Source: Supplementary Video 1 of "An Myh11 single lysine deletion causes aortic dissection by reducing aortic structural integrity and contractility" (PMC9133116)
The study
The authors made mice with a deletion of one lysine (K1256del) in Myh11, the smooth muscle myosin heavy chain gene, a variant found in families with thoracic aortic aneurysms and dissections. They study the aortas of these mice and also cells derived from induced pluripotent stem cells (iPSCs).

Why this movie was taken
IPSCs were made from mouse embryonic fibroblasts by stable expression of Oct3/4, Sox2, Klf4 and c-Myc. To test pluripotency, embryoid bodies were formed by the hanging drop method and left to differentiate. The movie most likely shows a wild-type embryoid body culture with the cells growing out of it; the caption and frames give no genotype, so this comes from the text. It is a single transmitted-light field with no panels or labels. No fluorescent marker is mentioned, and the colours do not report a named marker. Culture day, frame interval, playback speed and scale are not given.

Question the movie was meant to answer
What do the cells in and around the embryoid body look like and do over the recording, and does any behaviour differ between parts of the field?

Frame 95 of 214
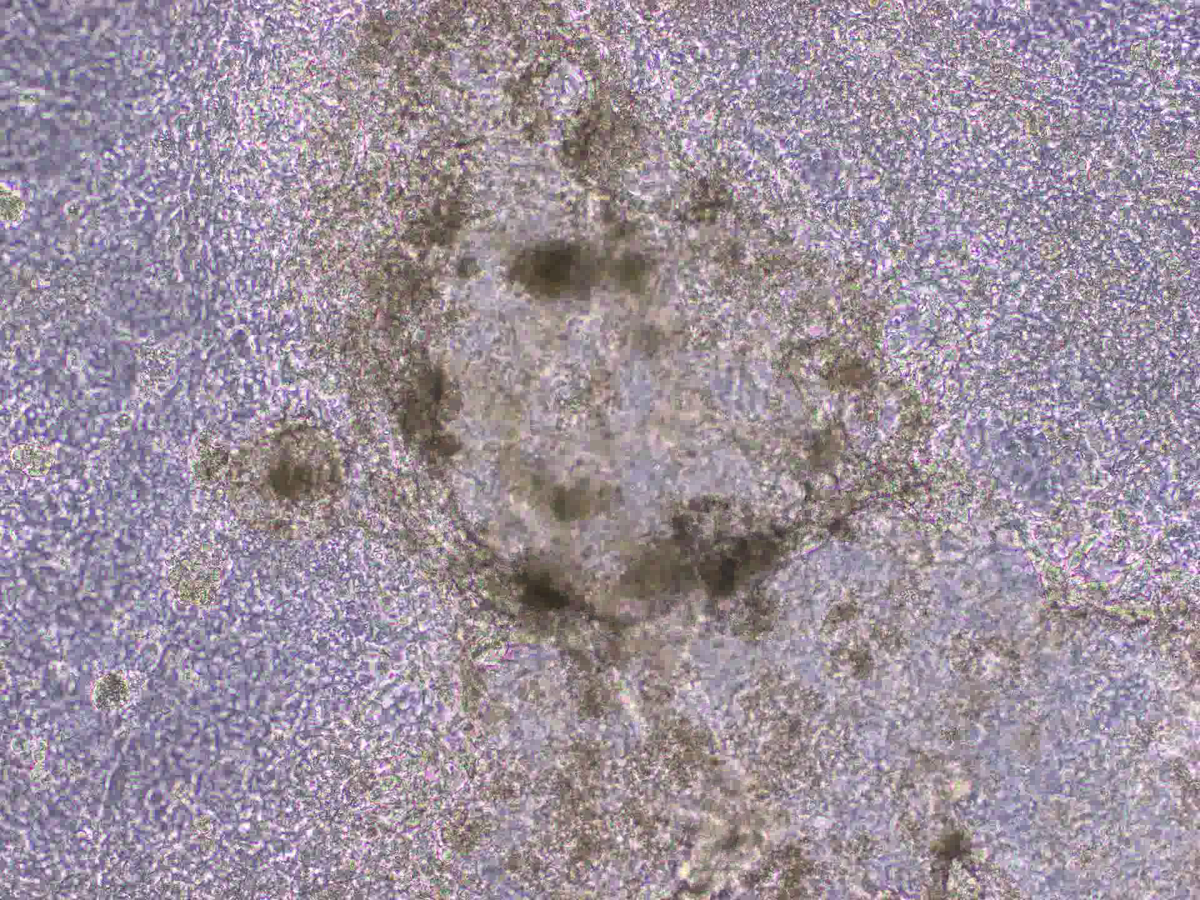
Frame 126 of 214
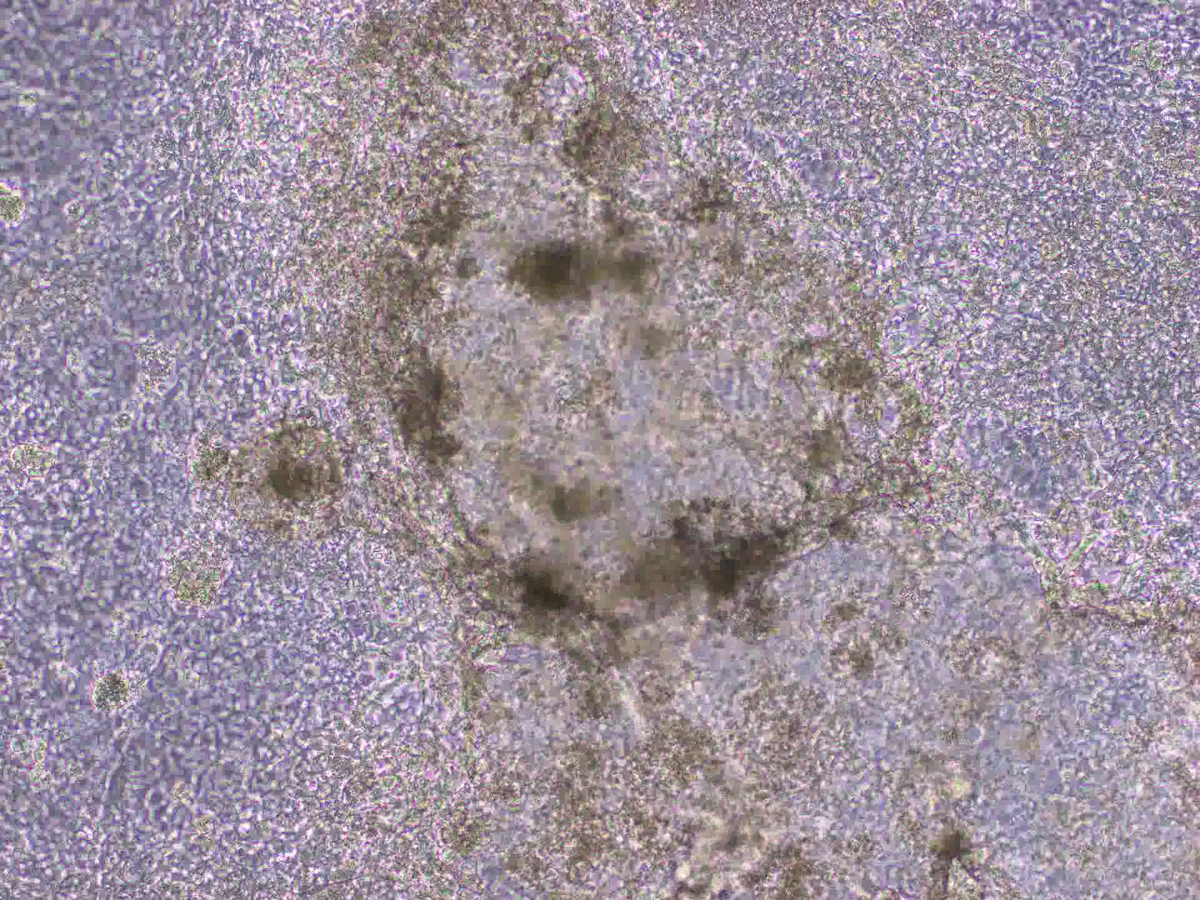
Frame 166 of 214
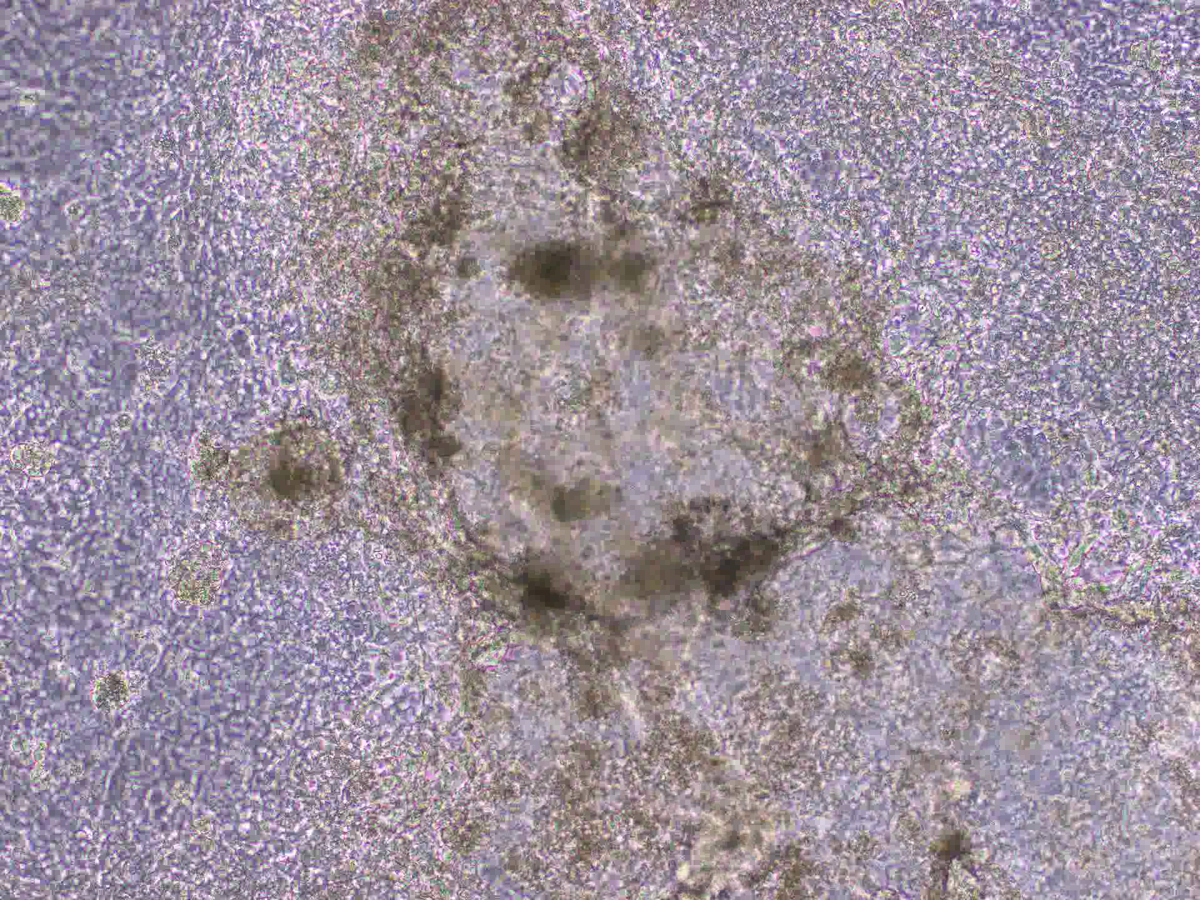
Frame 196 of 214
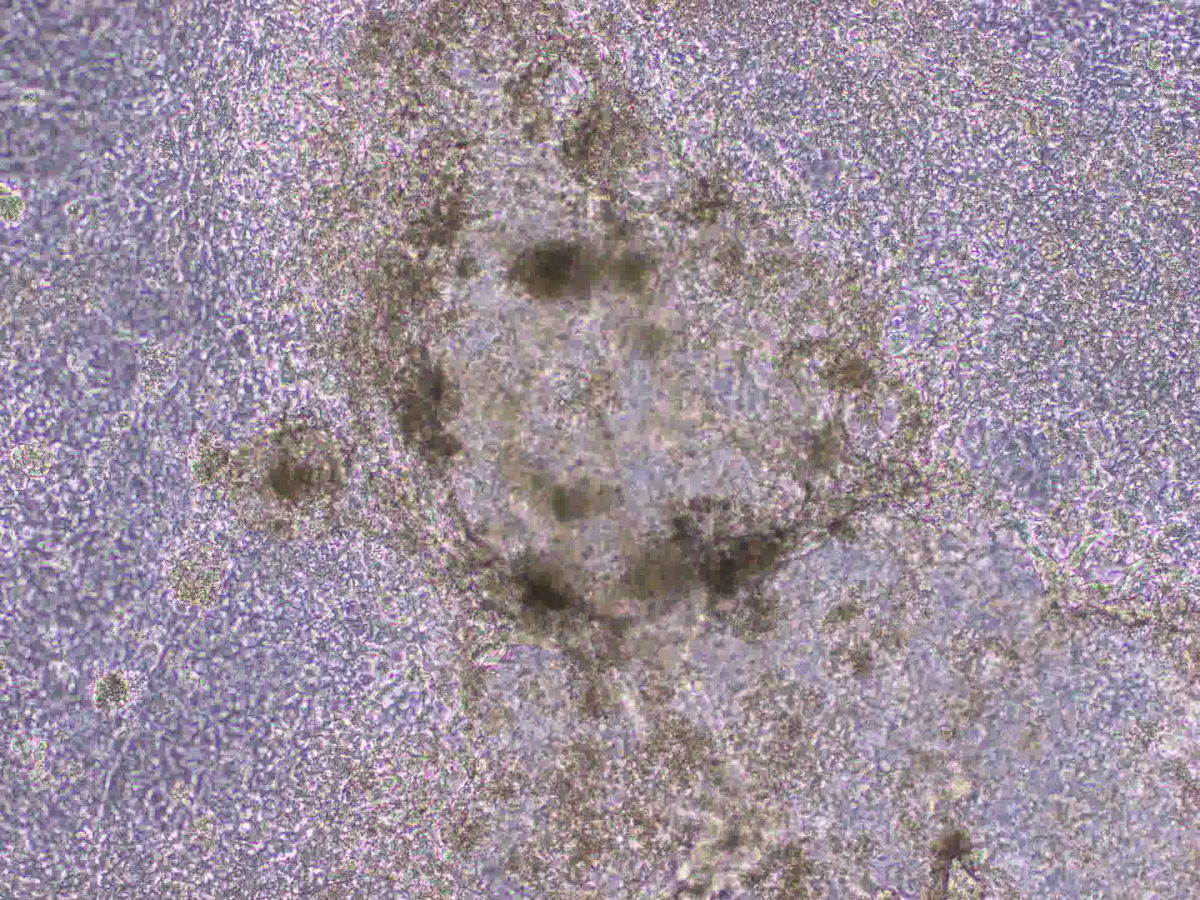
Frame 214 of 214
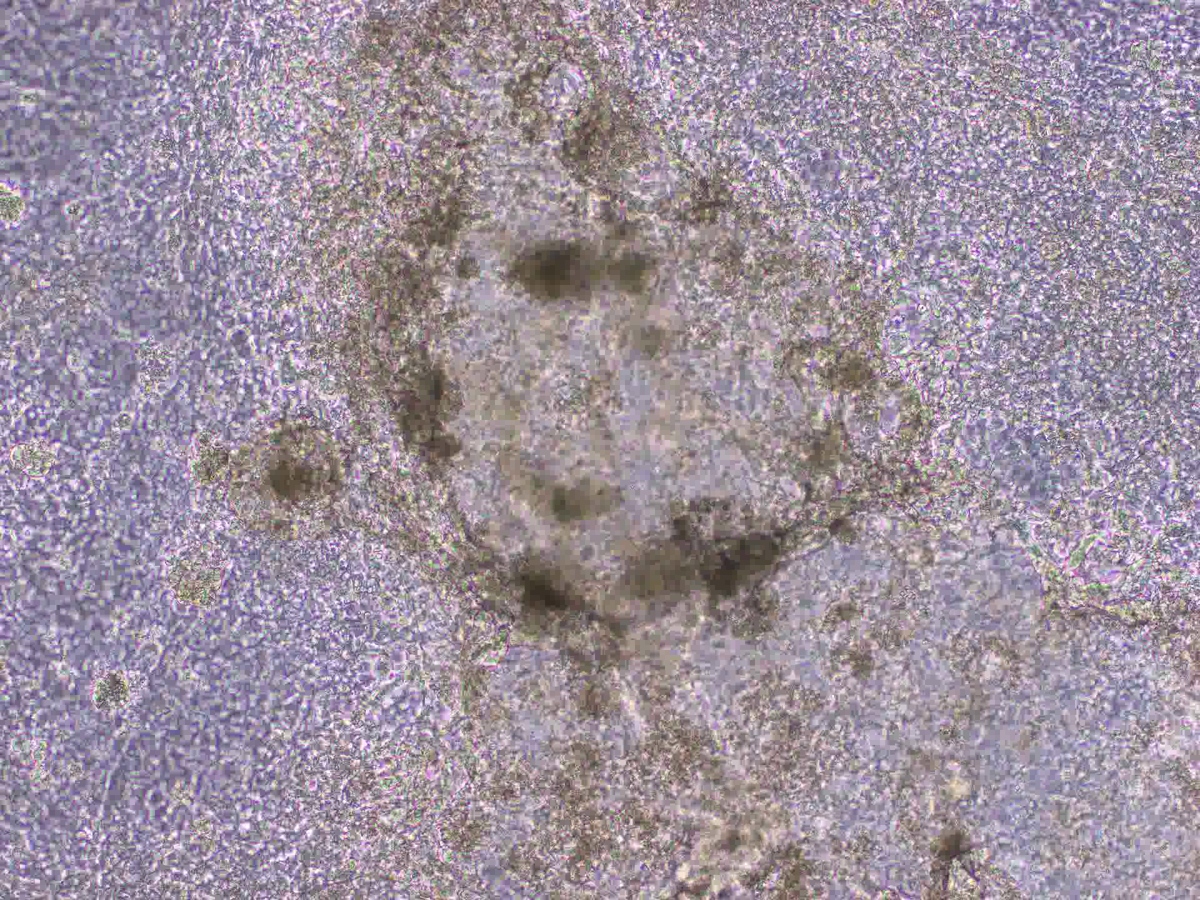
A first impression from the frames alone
Three early beats start and stop abruptly, and the slow rhythm restarts one full cycle after the last one. Frames and kymograph: beats near frames 10–118 are about 15–16 frames apart. The next three intervals are about 12–13 frames (beats near 130, 143, 156), then spacing returns to about 16 (172, 188, 204), with no visible ramp in or out. The beat near 172 follows the one near 156 by about one ordinary cycle. An undisturbed pacemaker continuing from frame 118 would have fired near 164 and 180 instead. Inference: the faster source reset or replaced the usual pacemaker, which argues against a protected, parasystole-like pacemaker running underneath. A faster second focus, a short run of re-entry or a two-state pacemaker would fit; gradual warming or slow medium change fits poorly. In other work, pacemaker sites in stem cell-derived cardiomyocyte cultures can relocate between beats (PMC8920264). This is only one episode, and the frame interval is unknown.

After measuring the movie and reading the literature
Brief speed-up, perhaps from a neighbouring pacemaker
A beating clump of mouse stem-cell-derived tissue beat about 15% faster for three cycles and then returned at once to its old rhythm, and movement tracking suggests, without proving it, that the three fast beats began slightly lower in the same strip of tissue than the slow ones.

What cannot be tested comes first: there are no timestamps, no electrical recording, no tissue above the top edge and no second episode. Cause is therefore inferred.

The tissue does speed up. It is a wild-type mouse embryoid body (legend), apparently the field printed in Supplementary Fig. 7D, seven days after plating. Of 13 intervals between 14 beats, ten average 15.4 frames and three in a row are 13.28, 13.02 and 13.25. Column, network and mound onsets and the end of contraction agree, as do three thresholds. The first return interval is an ordinary 15.46 frames, which leaves the rhythm about half a cycle out of step. There are no repeated frames, the background is still, and contraction lasts as long as before while rest is shortened. Lost camera frames are unlikely but cannot be wholly excluded.

The first reader inferred that a faster source replaced or reset the usual one. All 14 beats move the upper column before the network and mound, so a source entering from elsewhere in the field is not supported. Within that column, however, the order seems to change. Tracked displacement puts a lower knot after the top edge in 10 of 10 measured slow beats, and before it in 3 of 3 fast beats. A control built from slow cycles, in which the same order simply comes early, did not reproduce this at two of three thresholds. Fast beats also reach the mound about 0.4 frame sooner after the column. This favours a neighbouring site taking over briefly, and I withdraw my earlier claim of an unchanged starting point.

Several measurements speak against it. At the 70% threshold the first fast beat is not reversed. The lower column is already displaced when the previous contraction ends, so unfinished relaxation may contribute. A pattern-free test shows no clear reversal, and overall beat patterns look alike. One source that merely sped up remains a serious rival, and in that case a full-cycle restart needs no reset. The old rhythm continuing unseen is disfavoured, since three later beats fall half a cycle away from it.

The source paper reports only that wild-type bodies beat. Runs of short intervals and shifting pacemaker sites are already known in mouse ventricular cultures (PMC9541716), and wandering sites in stem-cell cultures (PMC8920264). This is one further case of a known kind. Voltage imaging of the column and the tissue above it would settle where the fast beats begin.

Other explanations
1) Same upstream source simply shortened its cycle, apparent site shift being a movement artefact: about 28%. For: same column first in 14/14 beats, pattern correlations alike, energy test negative. Against: tracked order reversed in 3/3 fast beats with same-order control. 
2) Short re-entry run: abrupt start and stop fit; no returning wave was identified and the broad route from column to mound is kept. A loop in or above the column is untested. About 8%.
3) Distant second focus entering by another route: no other measured region (left, right, rim, mound) preceded the top column in fast beats. Early ring and right-arm signal is explained by unfinished relaxation, 0.85-0.98 complete just before onset. About 3%.
4) Lost camera frames: would need similar losses in 3 successive rests; fast cycles depart from the slow path within about one frame after the mound's contraction ends, while up to 16 and usually zero blocks do so in left-out slow cycles (the 16 being one cycle at time zero). Not formally excluded without timestamps. About 4%.
5) Unrecorded stimulus, warming or medium change: no background shift or brightness step. About 6%.
6) Protected slow clock continuing beneath: predicts phases 10, 11, 12; seen 10.53, 11.52, 12.57 in 3 of 3 later beats. Disfavoured, about 1%. Playback-speed change: rejected, contraction duration unchanged.

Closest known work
NEAREST: PMC9541716 (opened), mouse ventricular cell cultures on electrode arrays. Same: occasional sequences of short intervals, and abrupt switching of the site of origin, discussed as competition between pacemaker regions. Differs: there short intervals go with smaller changes of activation pattern, read as the primary region speeding up; electrical, 15-min recordings of fetal/neonatal monolayers.
PMC8920264 (opened): pacemaker region relocates between consecutive beats in stem-cell-derived cultures. Same kind of event as my favoured reading; differs in method and in no three-beat fast run being described in the passages read.
PMC4452796 (opened): neonatal rat monolayers with several activation sites and pauses between bursts of faster beats.
PMC4337365 (opened): review of stochastic variation in pacemaker-cell intervals. PMC6773847 (opened) and PMC8178324 (opened): interval variability in stem-cell-derived cells and cardiomyocyte clusters.
LEFT AS NEW: only this instance, in a mouse iPSC embryoid body: one clean three-beat run with a half-cycle phase shift and a possible small shift of leading site.

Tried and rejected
My first claim, that every beat begins at the same top edge, was withdrawn: earlier tests did not subtract ongoing relaxation or resolve the column, and tests run for this revision point the other way. A fast/slow row-band difference already present in a check (rows 24-35: -2.51 against -1.07) had been put down to relaxation. Also tried: a second site in the left ring or right arm (rejected); drift before the run (slope -0.07 frame per beat over 7 intervals, driven by the last); a late-diastole projection (uninformative, 17 blocks and mixed signals); rim-knot delay (too noisy: 2.99, 5.72, 5.32 against 4.55, SD 1.03); frame-difference peaks for timing (mostly keyframes). The top-to-mound shortening is weaker or absent at the left edge (p=0.03-0.08) and right arm (p=0.05-0.69). Chance that the three shortest of 13 intervals are consecutive in random order: 11/286 = 3.8%, post hoc.

